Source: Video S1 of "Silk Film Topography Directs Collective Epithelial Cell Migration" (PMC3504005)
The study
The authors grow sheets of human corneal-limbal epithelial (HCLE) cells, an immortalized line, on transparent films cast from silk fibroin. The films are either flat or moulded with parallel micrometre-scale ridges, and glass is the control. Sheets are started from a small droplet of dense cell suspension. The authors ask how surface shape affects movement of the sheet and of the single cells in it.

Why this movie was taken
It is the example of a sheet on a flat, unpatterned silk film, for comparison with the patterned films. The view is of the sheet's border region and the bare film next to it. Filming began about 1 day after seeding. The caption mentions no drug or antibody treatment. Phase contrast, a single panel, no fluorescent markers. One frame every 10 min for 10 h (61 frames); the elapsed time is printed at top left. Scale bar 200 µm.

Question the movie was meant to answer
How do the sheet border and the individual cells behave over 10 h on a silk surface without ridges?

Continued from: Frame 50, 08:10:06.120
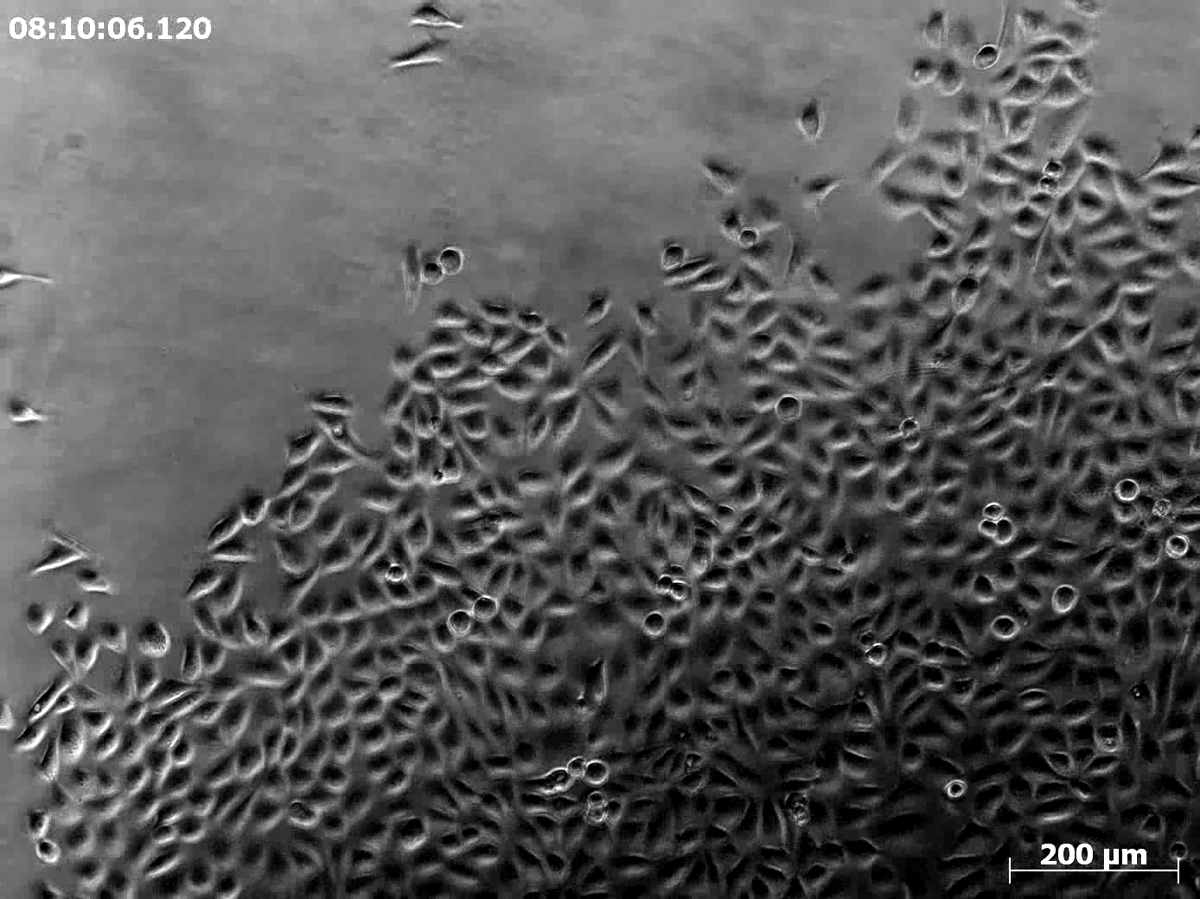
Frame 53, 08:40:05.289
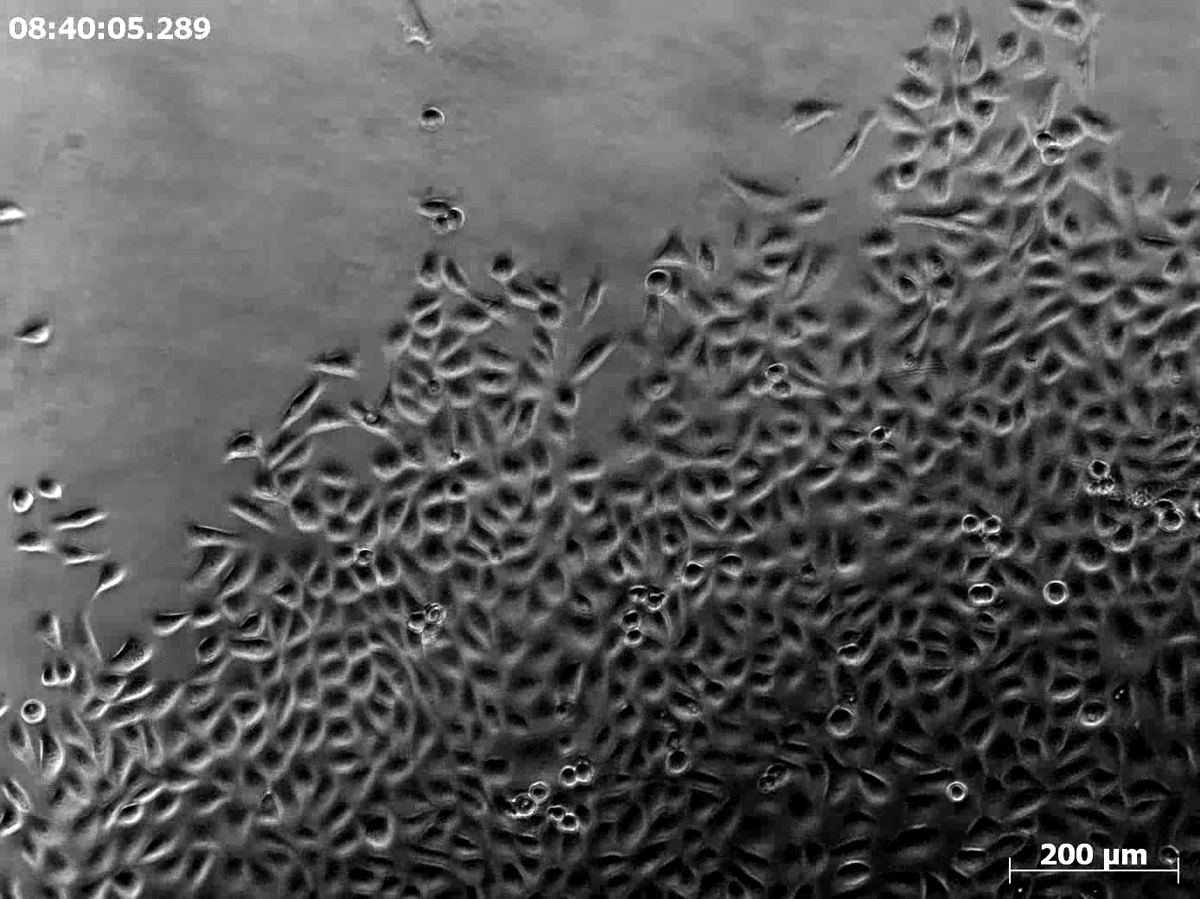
The bay is filling, while the film's farthest escapees have stopped invading. Bay-floor cells advance roughly 50 µm and the upper lobe becomes more compact, as if its cells are re-establishing contacts. Beside the middle lobe, however, a bare cleft deepens. The second escapee turns back about 75 µm toward the sheet, then rounds by 08:40, perhaps entering mitosis. The first also slips back slightly. Two other free cells crawl about 80 and 95 µm outward, so reversal is individual. Off the lower flank, several cells advance as a loose group, the rear one trailing a long process toward the border, probably still adherent.

Interior division continues: two adjacent round cells divide in turn by 08:20 and 08:30, and another, round for at least 30 minutes, is a pair by 08:40. The middle lobe's detached tip also needs correcting: its larger round cell stays single until 08:30 and appears as a pair at 08:40, so the earlier touching cells were probably not finished daughters.

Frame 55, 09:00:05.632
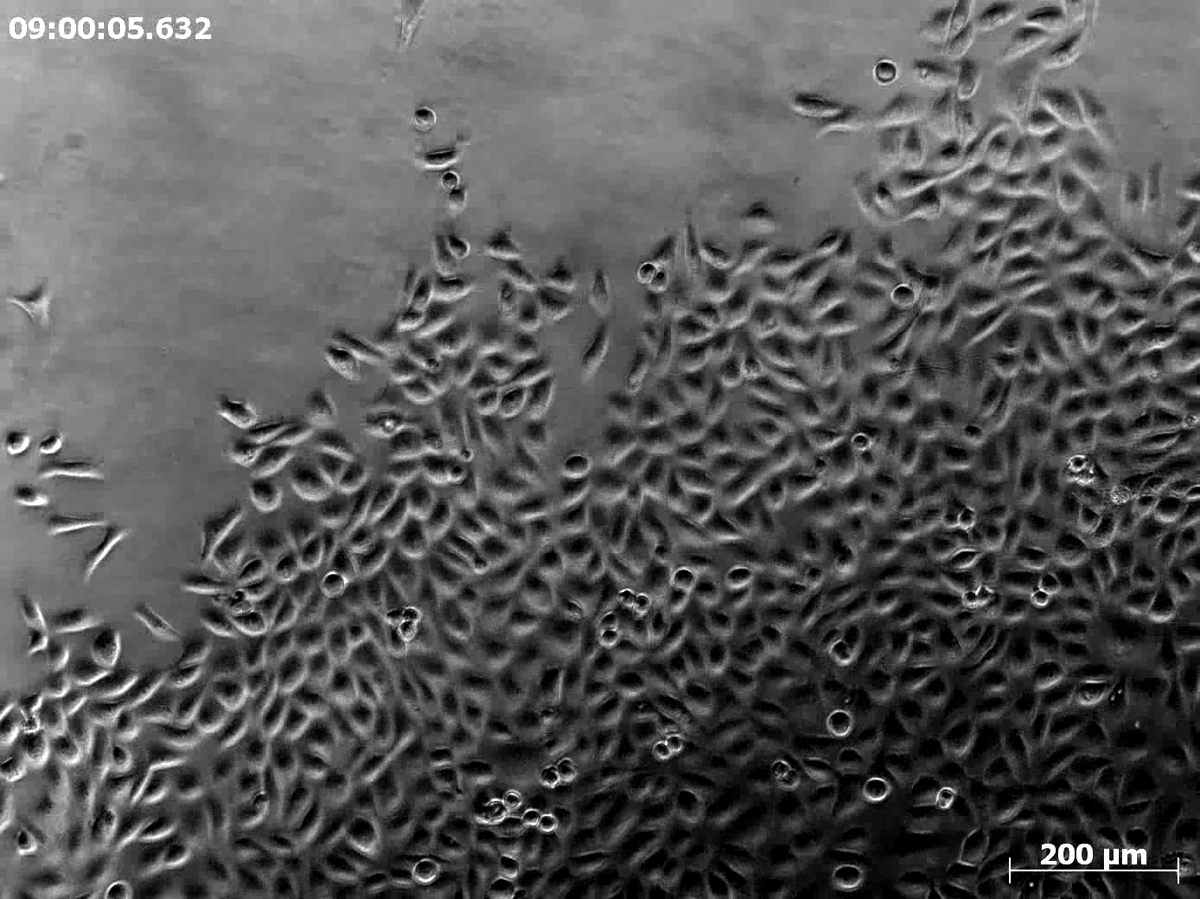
Cells at the sheet's edge are now letting go of stretched contacts, so more of the border moves independently. Off the lower flank, the rear free cell loses its long process to the border by 08:50 and then crawls outward, supporting the idea that it was a tether. Its companions keep moving outward about 40–70 µm, still as a loose group. At the flank, cells form a thin chain across an inlet at 08:50; by 09:00 it has broken, freeing one cell, and a thin arch over the gap below the middle lobe also fails. Probably the cells' pull exceeds what single end contacts can bear. The upper bay floor draws in its slender projections and becomes more compact with little net advance.

Beyond the middle lobe, the recent daughters and their neighbour move out 20–60 µm, while the escapee ahead stays round without dividing.

Division continues: round cells at both the bay and lower flank become pairs by 08:50, as does an interior one; another interior pair follows by 09:00.

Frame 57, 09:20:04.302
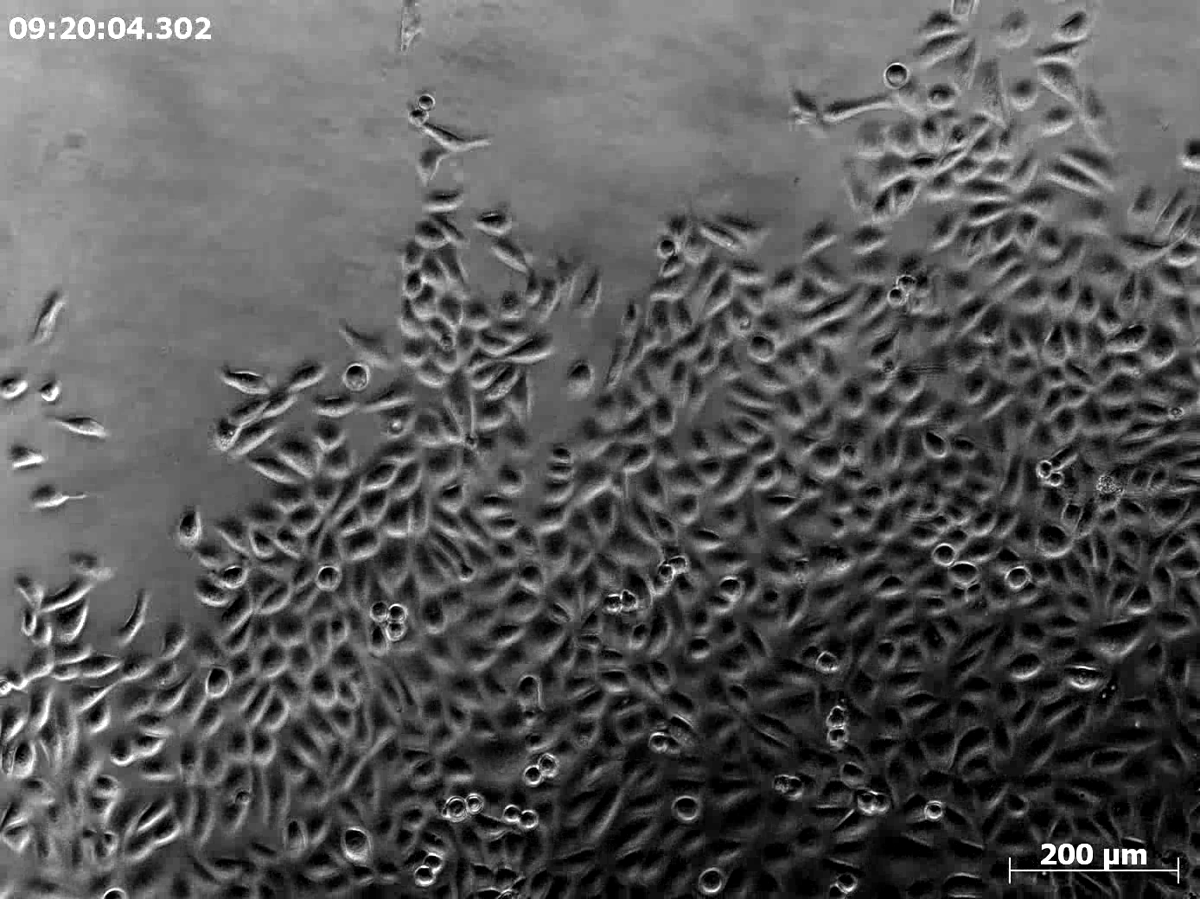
The small group beyond the middle lobe is relinking with the sheet by re-spreading and elongating, so detachment there was again temporary. Its daughters flatten and stretch by 09:10, and by 09:20 the lobe's front has moved up about 50 µm behind them, leaving a loose chain. The escapee ahead, round since 08:40, becomes a pair by 09:10; it was therefore probably in mitosis, which explains why it stopped.

Five free cells off the lower flank move outward about 35–65 µm, roughly in parallel, with little visible contact. Shared repulsion from the crowded border could explain this without ridges. Their sixth companion stays behind and flattens near the flank. The upper lobe loosens, with one leader stretched long and thin.

Division is brisk: three deep round cells become pairs by 09:10. One beneath the cleft is round at 09:10 but apparently two flattened daughters by 09:20, while a three-cell interior cluster stays round.

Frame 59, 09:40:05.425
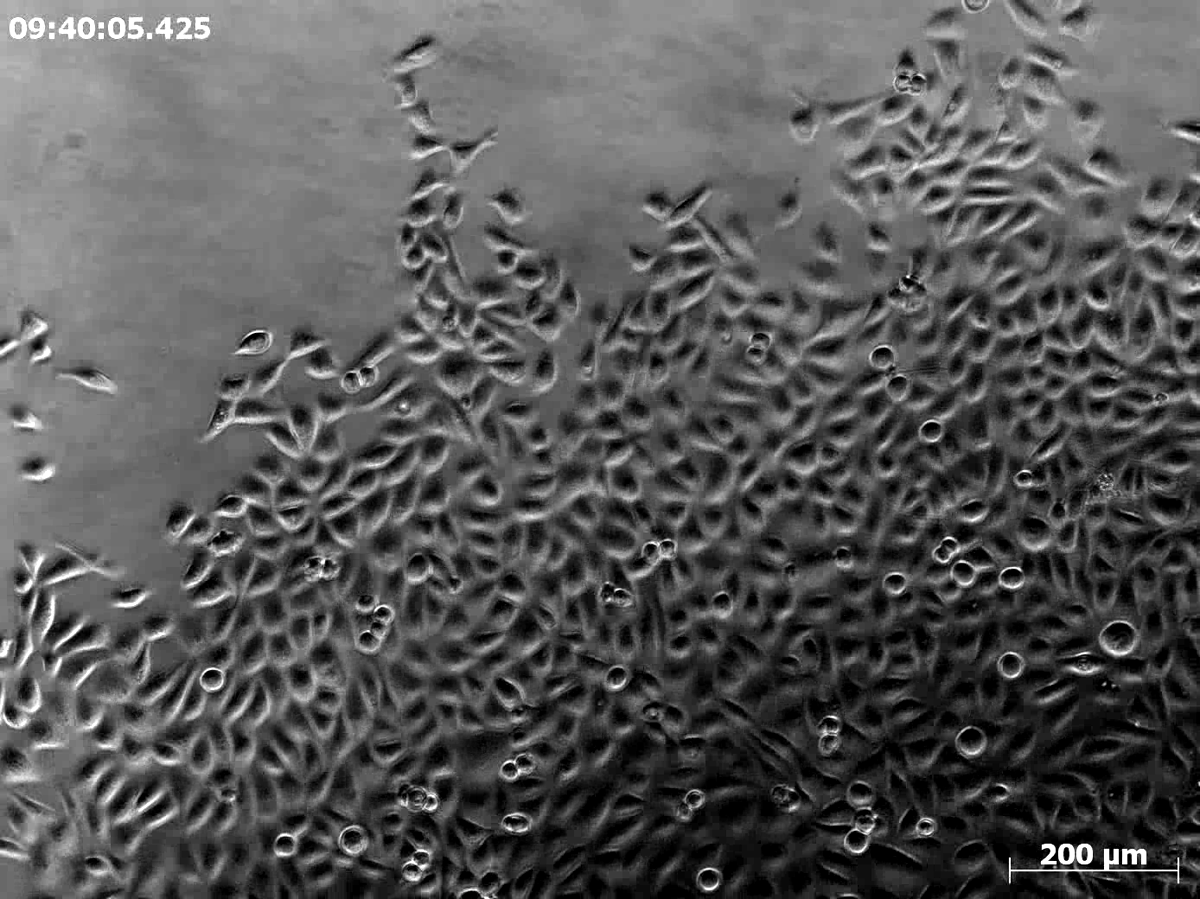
The middle lobe's chain now reaches its farthest escapees, because cells approach from both sides. The escapee's two daughters, still round at 09:30, have re-spread by 09:40, and the first escapee slips back about 30 µm to meet them. Renewed contacts probably let the chain act as a bridge, and followers partly close the cleft beside the lobe. Elsewhere cohesion is falling: cells on the upper bay floor move apart and one stands free.

Off the lower flank, the parallel course is breaking up. Five cells travel about 40–55 µm outward, but the leader stalls and two of them catch it, so persistent repulsion cannot be their only guide.

The round cell beside the middle lobe finally becomes a pair by 09:40, as does one at the upper lobe, so prolonged rounding there was probably slow mitosis. Several interior cells also divide, while two unusually large ones round up, possibly polyploid cells entering mitosis.

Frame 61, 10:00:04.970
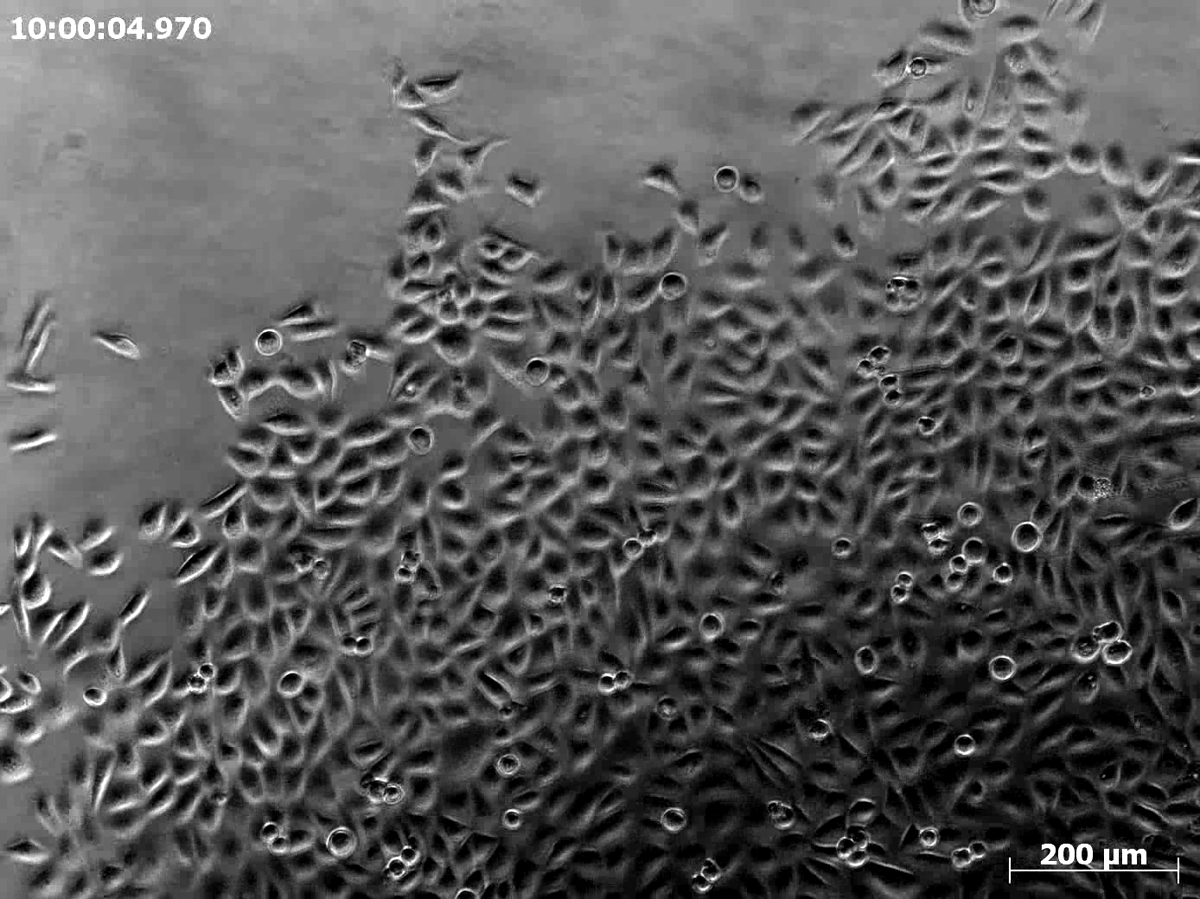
The sheet is consolidating behind its front: the middle lobe's chain slips back about 30 µm at its tip, while followers widen its base and largely fill the cleft beside it. Tension in the relinked chain may draw the leaders in, though they could simply have reversed. Cells on the upper bay floor stay loose; two stand free by 09:50, and one has apparently rounded by 10:00.

Off the lower flank, the leaders stay nearly in place and stretch side by side, while followers gain about 30–55 µm, one along the margin.

Both very large interior cells divide, one by 09:50 and the other by 10:00, apparently into two each. The third body beside the later pair is a granule-filled neighbour that was already there, so such large cells can also divide in the ordinary bipolar way. Ordinary pairs also form at the lower flank by 09:50 and below the upper lobe by 10:00.

Over 10 h, the border invades flat silk through repeated detachment, relinking and division. Free cells keep individual paths, yet the packed interior still flows together at about 65 µm/h, obliquely outward and toward the lower flank, as it has throughout; the crowd holds a common course that no ridges supply.

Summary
The HCLE sheet invades bare, flat silk by crawling, losing and remaking contacts, and dividing, while its packed interior flows along behind. Between 00:00 and 10:00 the sheet covers a further 0.57 mm² at a nearly steady rate, a mean border advance of about 400 µm, or 40 µm/h; locally it ranges from about 150 µm in the bay to 500 µm at the middle lobe. Cells more than 100 µm behind the margin move at about 65 µm/h in nearly one direction throughout, obliquely outward and toward the lower flank. Migration probably drives most of the expansion, with division supplying cells behind and at the front. By 01:10 small groups push out as lobes. By 03:00 the border fragments, and by 03:40 followers have re-knit much of it. An upper lobe then sharpens behind a few leaders (04:20–04:50) and broadens as others share the lead (05:40). Its slender, aligned cells suggest junctional tension, though force and cadherin are not visible here. From 06:20 escapees outrun the sheet, and stretched contacts fail while followers fill gaps behind. Some escapees reverse or stop; one divides by 09:10, and its daughters help form a chain to the middle lobe by 09:40. Divisions recur throughout, among free, border and interior cells alike.

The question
Without ridges, the border advances as changing lobes, with net motion toward open film (00:00, 03:40, 06:20, 08:10, 10:00). Single cells detach, exchange partners (04:30), rejoin, reverse or travel along the margin. Free cells can cover 70–120 µm in 30–40 minutes, faster than the border. One leader keeps an outward course from 03:30 to 08:10, about 500 µm at over 100 µm/h. Free cells share no lasting axis; occasional parallel courses break up (09:20–10:00). Packed interior cells do share a direction, about 0.8 on a scale where 1 is perfect agreement, against about 0.5 near the margin.

The movie answers well for the border, free cells and group motion inside the sheet. Interior cells are harder to follow one by one for hours at 10-minute intervals. One flat film also cannot show that absence of ridges causes this behaviour; that needs the patterned films, glass and replicates.

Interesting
First, the interior keeps a common, oblique course for 10 h on a film with no ridges. That it moves so is well supported, because bare film and rounded free cells stay in place. Whether followers crawl, are pulled by leaders or are pushed by crowding is not shown. Traction imaging, a density map of the whole sheet and blocking of junctions or division would separate these.

Second, detachment is often reversible: one cell rejoins the middle lobe and escapes again within half an hour (06:20–06:40), and a leader's daughters rejoin a chain (09:10–09:40). Cadherin contact, attractive cues or random repolarization could each contribute; E-cadherin imaging and tracking of isolated cells would help.

Third, mitosis varies. One margin cell stays round for about 70 minutes before splitting (05:20–06:40). One oval cell gives three touching bodies (08:10), as perhaps does an unusually large one (04:40), which could be multipolar mitosis; neighbours or blebbing death could mimic it, and two later large cells divide into two (09:50, 10:00). Confidence is moderate to low. Labelled DNA, spindles and centrosomes at shorter intervals would test it.

